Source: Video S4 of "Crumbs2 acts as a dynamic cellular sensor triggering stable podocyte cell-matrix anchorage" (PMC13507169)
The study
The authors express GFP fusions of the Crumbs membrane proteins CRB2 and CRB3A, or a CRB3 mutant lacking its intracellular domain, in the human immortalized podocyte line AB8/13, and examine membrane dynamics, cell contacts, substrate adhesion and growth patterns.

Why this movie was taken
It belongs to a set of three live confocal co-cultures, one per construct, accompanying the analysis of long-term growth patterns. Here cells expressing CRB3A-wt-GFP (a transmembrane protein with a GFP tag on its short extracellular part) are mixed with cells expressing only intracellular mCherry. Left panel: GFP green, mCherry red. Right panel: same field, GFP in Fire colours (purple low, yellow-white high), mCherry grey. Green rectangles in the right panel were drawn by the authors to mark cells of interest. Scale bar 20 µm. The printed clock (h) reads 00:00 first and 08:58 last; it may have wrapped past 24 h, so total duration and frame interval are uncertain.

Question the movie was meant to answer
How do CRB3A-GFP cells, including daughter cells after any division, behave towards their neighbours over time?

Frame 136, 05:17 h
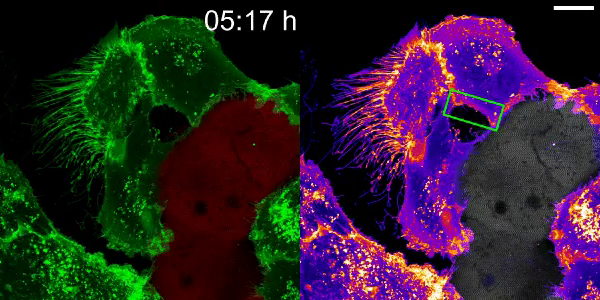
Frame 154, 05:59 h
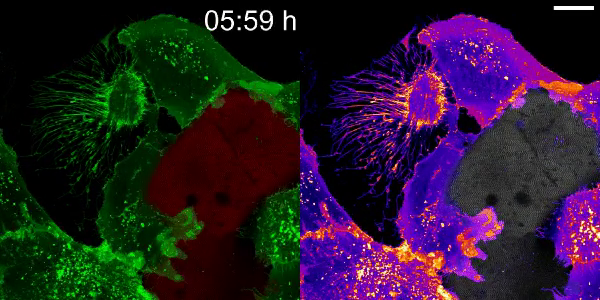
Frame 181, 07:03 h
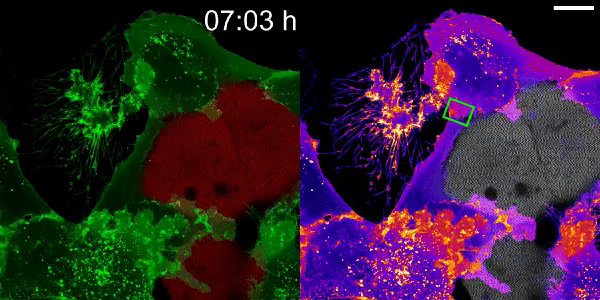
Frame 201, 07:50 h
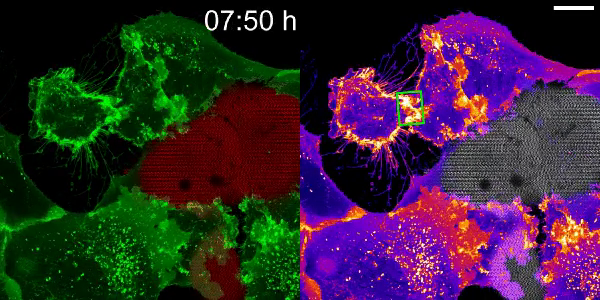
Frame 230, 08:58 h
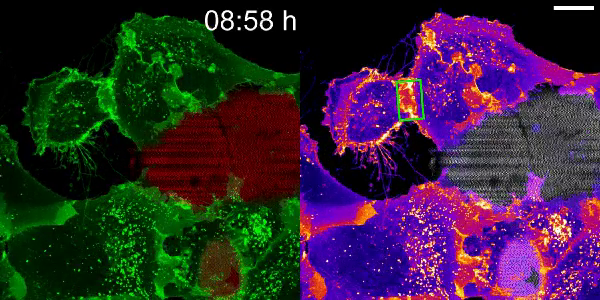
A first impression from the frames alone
Hollow CRB3A-positive rings on retraction fibres, resembling migrasomes made during mitotic rounding. Seen: as the central cell rounds, its fibres branch and carry small swellings along their length and at their tips. In the close-ups from about frames 158-177 several are hollow rings rather than solid dots. Some stay at fixed places in the gap to the end (frames 190-230), after many of the fibres around them have thinned or gone. Known: migrasomes are vesicles with a lumen that grow on retraction fibres, usually behind migrating cells, and podocytes have been reported to release them. Inference: CRB3A cells in mitosis may deposit CRB3A-bearing migrasomes at their old outline. These could mark the substrate or pass membrane protein to neighbours. The notes treat the fibres only as anchors and guides. The first division's fan breaks into short dashes (frames 53-61) without clear rings at this resolution, so ring formation may depend on how long the fibres last.

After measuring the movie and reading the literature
Dividing kidney cells leave a few hollow bubbles
In two of four kidney filter cells filmed rounding up to divide, between one and about four of the many swellings on the threads left stuck to the dish looked like hollow membrane bubbles 1 to 2 micrometres wide, and in each case one outlasted most of its threads.

The tests that would identify these objects could not be run: there is no migrasome marker, no depth series, no inert membrane label, and no comparable non-dividing retraction. What follows is shape and timing only.

A cell rounding for division pulls its body in and leaves a fan of membrane threads on the glass. Four such events were examined: two CRB3A divisions in Video S4, one CRB2 division in mmc4, and one retraction of a tail-less CRB3 cell in mmc6 that the authors say divides. Hollow swellings were found in two of the four.

In the second CRB3A division, three gap swellings start as solid thickenings (0 of 33 measurements hollow, frames 140-150) and then have dim centres and bright rims (30 of 30, frames 169-178), about 1.7-2.2 um across. A fourth object has a closed hollow profile in a 12-frame average, where solid simulated discs do not dip. Most other swellings are solid.

Persistence is weaker than first reported. Two of the three lose their hollow centre abruptly and together near frame 182; only one still looks ring-like to about frame 218. All three spots stay in place. A change of focus, or renewed pulling by the respreading daughter, could explain this and cannot be excluded.

In the CRB2 movie one ring, about 1.3 um wide, is hollow in all 16 frames in which it appears. It stands alone after its threads have gone, then vanishes in one interval with no cell over it. It is the best evidence, but one object. The first CRB3A fan gave no persistent ring. The tail-less cell left only unresolved puncta and a thread loop that the hollow test mistook for a ring, so loops are a real rival.

The likeliest reading, about 65%, is that a minority of these swellings are membrane-walled vesicles like migrasomes. The size, the place and the swelling-first order match published descriptions, and podocytes are known to release migrasomes. A ring in a CRB2 cell argues against a CRB3A-only effect. Marking the substrate or feeding neighbours is unsupported; some sites were simply covered by the respreading daughter.

The source text, captions and the figures viewed (Figs 7, 8, S9, S11) do not report them. Migrasomes without migration are already mentioned after toxin treatment. What remains new is only the setting: threads left by podocytes rounding to divide.

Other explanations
1. Fibre loops or curled ends (about 15%). For: in mmc6 the strongest low-ratio spot (0.67 at (73,51)) lies on a visible polygonal fibre loop, so the hollow test is fooled by loops. Against: closed compact walls in C, D and the isolated mmc4 ring.

2. Focus, compression or sampling making solid dots look hollow (about 12%). For: main-movie objects are 4-5 px, and B and D lose the dip together. Against: solid discs and intracellular spots rarely score hollow; mmc4 ring hollow in 16 of 16 frames.

3. Adhesion or membrane patches on the glass (about 6% for rings; a leading option for solid dots and mmc6 puncta). For: fixed positions. Against: hollow profiles.

4. Retractosomes: 50-250 nm, too small for the rings, possible for fine beads.

5. CRB3A-specific effect (about 2%): one ring in a CRB2 cell argues against it. The tail-less movie lacks a resolved ring, so it cannot exclude a role for the tail in ring formation.

6. Apoptotic footprint: unlikely, the cells divide and respread.

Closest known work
Nearest opened: PMC11473597 (JCB 2024 review, passages): migrasomes of 0.5-3 um at tips or junctions of retraction fibres, forming over hours, called migration-dependent; cites podocyte release (Liu 2020). Same: size, site, cell type. Differs: the setting here is rounding for division, and hollow profiles appear within tens of minutes.

PMC9950420 (passages): local swelling first, then TSPAN4 stabilisation, in migrating cells. Same: swelling-first order. Differs: no division, markers measured.

PMC13694260 (passages): podocyte migrasomes increase with injury. Same cell type; no hit for mitosis or Crumbs.

PMC12528690 (passages): apoptotic footprint vesicles; also cites non-canonical migracytosis, migrasomes in viable cells without migration after TcdB3. So 'without migration' is already known; differs in toxin or death.

PMC7617726 (searched inside): no passage on mitosis returned.

Openings only: PMC11900186 (tension-driven bulging at tubular junctions), PMC9106588 and PMC4910015 (mitotic retraction fibres).

What is left as new: the setting only, mitotic-rounding fibres in podocytes, seen in 2 of 4 retractions. Nine searches gave no title or opening reporting it; they cover titles and abstracts of open papers only.

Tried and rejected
- Whole-fan hollow count: few hollow, so no population claim.
- First CRB3A division as a repeat: no persistent ring. Counts against.
- mmc6 as a repeat: puncta unresolved; low-ratio spots were 2 of 40, 2 of 30 and 1 of 19, the strongest on a fibre loop. Rejected.
- Persistence of several rings to frame 230: not confirmed; only C stays ring-like after frame 182, until about 218.
- Non-mitotic comparison: no suitable bare-gap retraction in the inspected mmc2 area, so specificity to division is untested.
- Ring formation depending on fibre lifetime: untested.
- mmc6 mCherry remnants, frames 160-200: lumpy, cause unclear, not counted.
- Duplicate frames in the main movie: none (minimum difference 6.5). Focus drift could not be measured independently.

